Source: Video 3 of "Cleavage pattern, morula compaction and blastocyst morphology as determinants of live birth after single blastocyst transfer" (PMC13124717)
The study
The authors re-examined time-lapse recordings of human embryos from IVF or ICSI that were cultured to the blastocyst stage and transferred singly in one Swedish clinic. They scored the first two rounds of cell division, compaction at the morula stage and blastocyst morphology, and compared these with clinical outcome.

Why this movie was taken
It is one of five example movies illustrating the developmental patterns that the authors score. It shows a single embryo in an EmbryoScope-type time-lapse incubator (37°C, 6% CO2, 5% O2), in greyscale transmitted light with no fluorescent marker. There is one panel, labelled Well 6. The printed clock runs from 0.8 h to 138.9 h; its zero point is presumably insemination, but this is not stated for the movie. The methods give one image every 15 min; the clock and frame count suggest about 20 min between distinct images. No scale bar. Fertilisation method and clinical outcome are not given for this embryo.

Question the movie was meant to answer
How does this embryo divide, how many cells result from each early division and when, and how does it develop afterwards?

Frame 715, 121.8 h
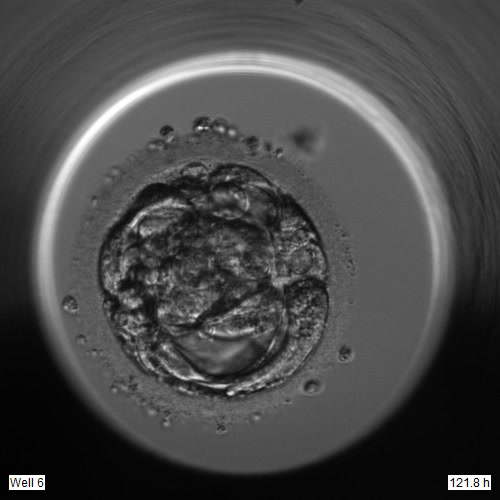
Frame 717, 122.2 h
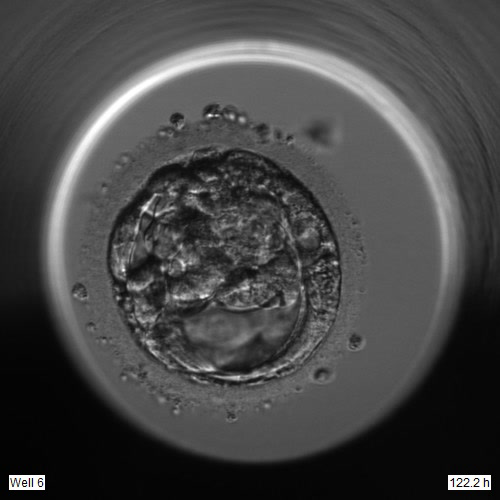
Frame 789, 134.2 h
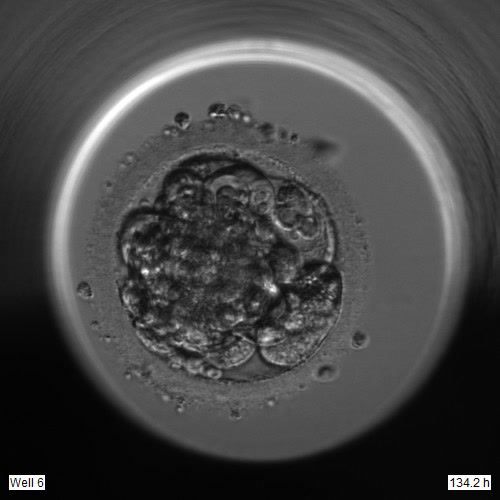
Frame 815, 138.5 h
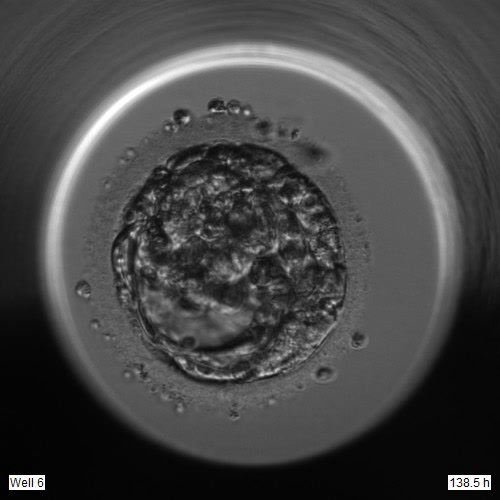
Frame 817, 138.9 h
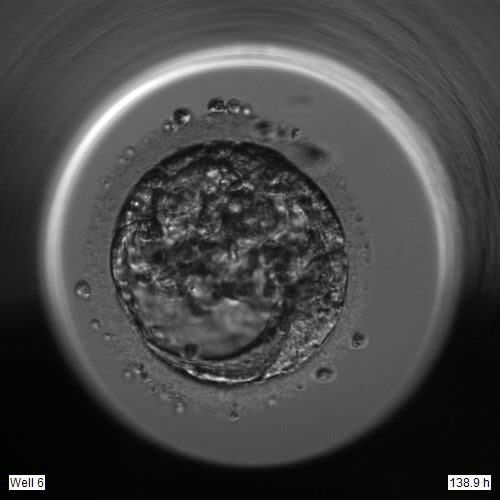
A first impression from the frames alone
A separate vesicle inflates as the main cavity empties and outlasts it. Frames: at 121.8 to 122.2 h cells with a round inner body lie between a smooth inner wall and the zona, just above the excluded cell. From 124.2 h, as the main cavity starts shrinking, a clear thin-walled pocket grows at that place. It holds a lobed body by 130.2 h and stays inflated at 134.2 h while the main mass is dense. Inference: this is a fluid compartment sealed independently of the main cavity. It might be a vesicle made by partly excluded cells that can pump on their own, or fluid diverted from the leaking cavity. A swelling, dying cell is a strong alternative.

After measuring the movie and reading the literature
A side bubble swells while the blastocyst collapses
In one human embryo, while the main fluid cavity emptied over several hours, a clear round bubble beside an excluded cell grew from about 26 to 40 micrometres and kept its size for almost nine hours; whether it was one swelling cell or a small separate cavity could not be tested.

What caused this bubble could not be tested: that needs focal planes and stains, and the movie has one unstained plane. What follows is one pocket in one embryo.

The embryo compacts incompletely, leaving a cell outside the blastocyst, and its cavity fills, empties and refills. The first reader saw a clear vesicle swell beside the excluded cell as the cavity emptied. The images bear this out. At 121.6-123.3 h a round, sharply bounded body of about 21-26 um sits between the inner cavity wall and the zona. It expands as one outline to about 40 um by 125.4 h and holds that size until 134.2 h. The main cavity falls from about 9000 to 3000 square pixels between 124.0 and 127.4 h and cannot be outlined by 128 h. The body existed before the cavity began to shrink, and its growth stopped while emptying continued.

The pocket sizes are hand outlines. An automated smooth-area count confirms the collapse but does not isolate the pocket: its flank value overlaps earlier values until about 127 h and drops at 134 h, when the pocket is plainly inflated.

Between 134.2 and 134.8 h wall contrast falls from 79 to 18, below anything earlier, though it had dipped to 31 before. The clear area then reaches the zona without a resolved wall. Its grey level ends near that of the medium, had begun to rise at 133.1 h, and does not match perivitelline fluid, so rupture is plausible but not shown. By 136.2 h the refilling main cavity has displaced it.

I favour a ballooning, probably dying, outer cell (about 45%): cell-sized start, single thin outline, eccentric granular remnant, no recovery. Against it are the almost nine-hour plateau and a wall that is thick in places. A small separate cavity lined by several cells is the main rival (about 30%); other clear domes form at the top flank. A neck to the main cavity out of plane remains possible (about 20%). Separation is seen only in this plane.

Three other distinct embryos show no such pocket in sampled frames, but their collapses are brief or absent. Video2 and Video4 are the same recording in all 53 frames compared.

The source paper labels this movie only as rapid first cleavage and did not score collapses. The nearest paper I opened describes vacuole-bearing cells left out of compaction on days 3-4. What is left as new is the timing against a slow collapse, in one embryo: a new case of a known kind.

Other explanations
1. Small separate cavity lined by several flattened cells and sealed from the main cavity: about 30%. For: holds its size while the main cavity empties; 40 um is wide for one cell; thickened wall; other clear domes at the top flank, including a new one at 133.1-133.8 h. Against: no cell boundary or nucleus resolved in the wall; single-cell-like start; no re-inflation seen.

2. A compartment of the main cavity (fold or stretched outer trophectoderm), joined out of plane: about 20%. For: fastest growth overlaps the first shrinkage; nested thin domes at the top flank. Against: a distinct wall lies between them at 121-124 h in this plane, and a joined pocket should empty too. One plane cannot exclude a narrow neck.

3. Perivitelline fluid alone: under 5% for 121-134.2 h, because the pocket has its own wall while true perivitelline space in the same frames is featureless at about 80 grey. From 134.8 h it is a likely identity for the clear area.

4. Focus or frame artefact: under 2% for the pocket; more plausible for the final loss of wall contrast.

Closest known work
Nearest paper opened: PMC9627164 (passages), on vacuoles in day 3-4 human embryos. Same: fluid-filled swelling, vacuole-bearing cells left out of compaction, and cited speculation that vacuoles mark apoptosis or necrosis. Different, and left as new: in one embryo, a pocket on day 5-6 that enlarges through a slow collapse and keeps its size for almost 9 h.
PMC13124717 (source, opened at passages): excluded cells, no vesicle.
Abstract openings only, not opened: PMC6993169 (spontaneous blastocyst collapse as outcome marker; no vesicle in the part read); PMC8445475 and PMC10656516 (microlumens and cavity formation; several compartments, but micrometre lumens); PMC5575028 (genetics of cells excluded from blastocysts; no fluid compartment in the part read).

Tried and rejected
Automated texture segmentation confirmed the collapse but not the pocket's growth. Flank kymographs gave a clear band but no clean wall track. A one-for-one transfer of fluid from the main cavity was set aside, since the pocket plateaus while the cavity still shrinks. Frame-splice and drift artefacts were rejected after 717. Treating frame 793 as the same intact vesicle was rejected on wall contrast. Literature searches on vesicles, vacuoles, multiple cavities, exclusion and cell swelling found no matching report, but the search covers titles and abstracts of open papers only, so this is weak evidence of absence.

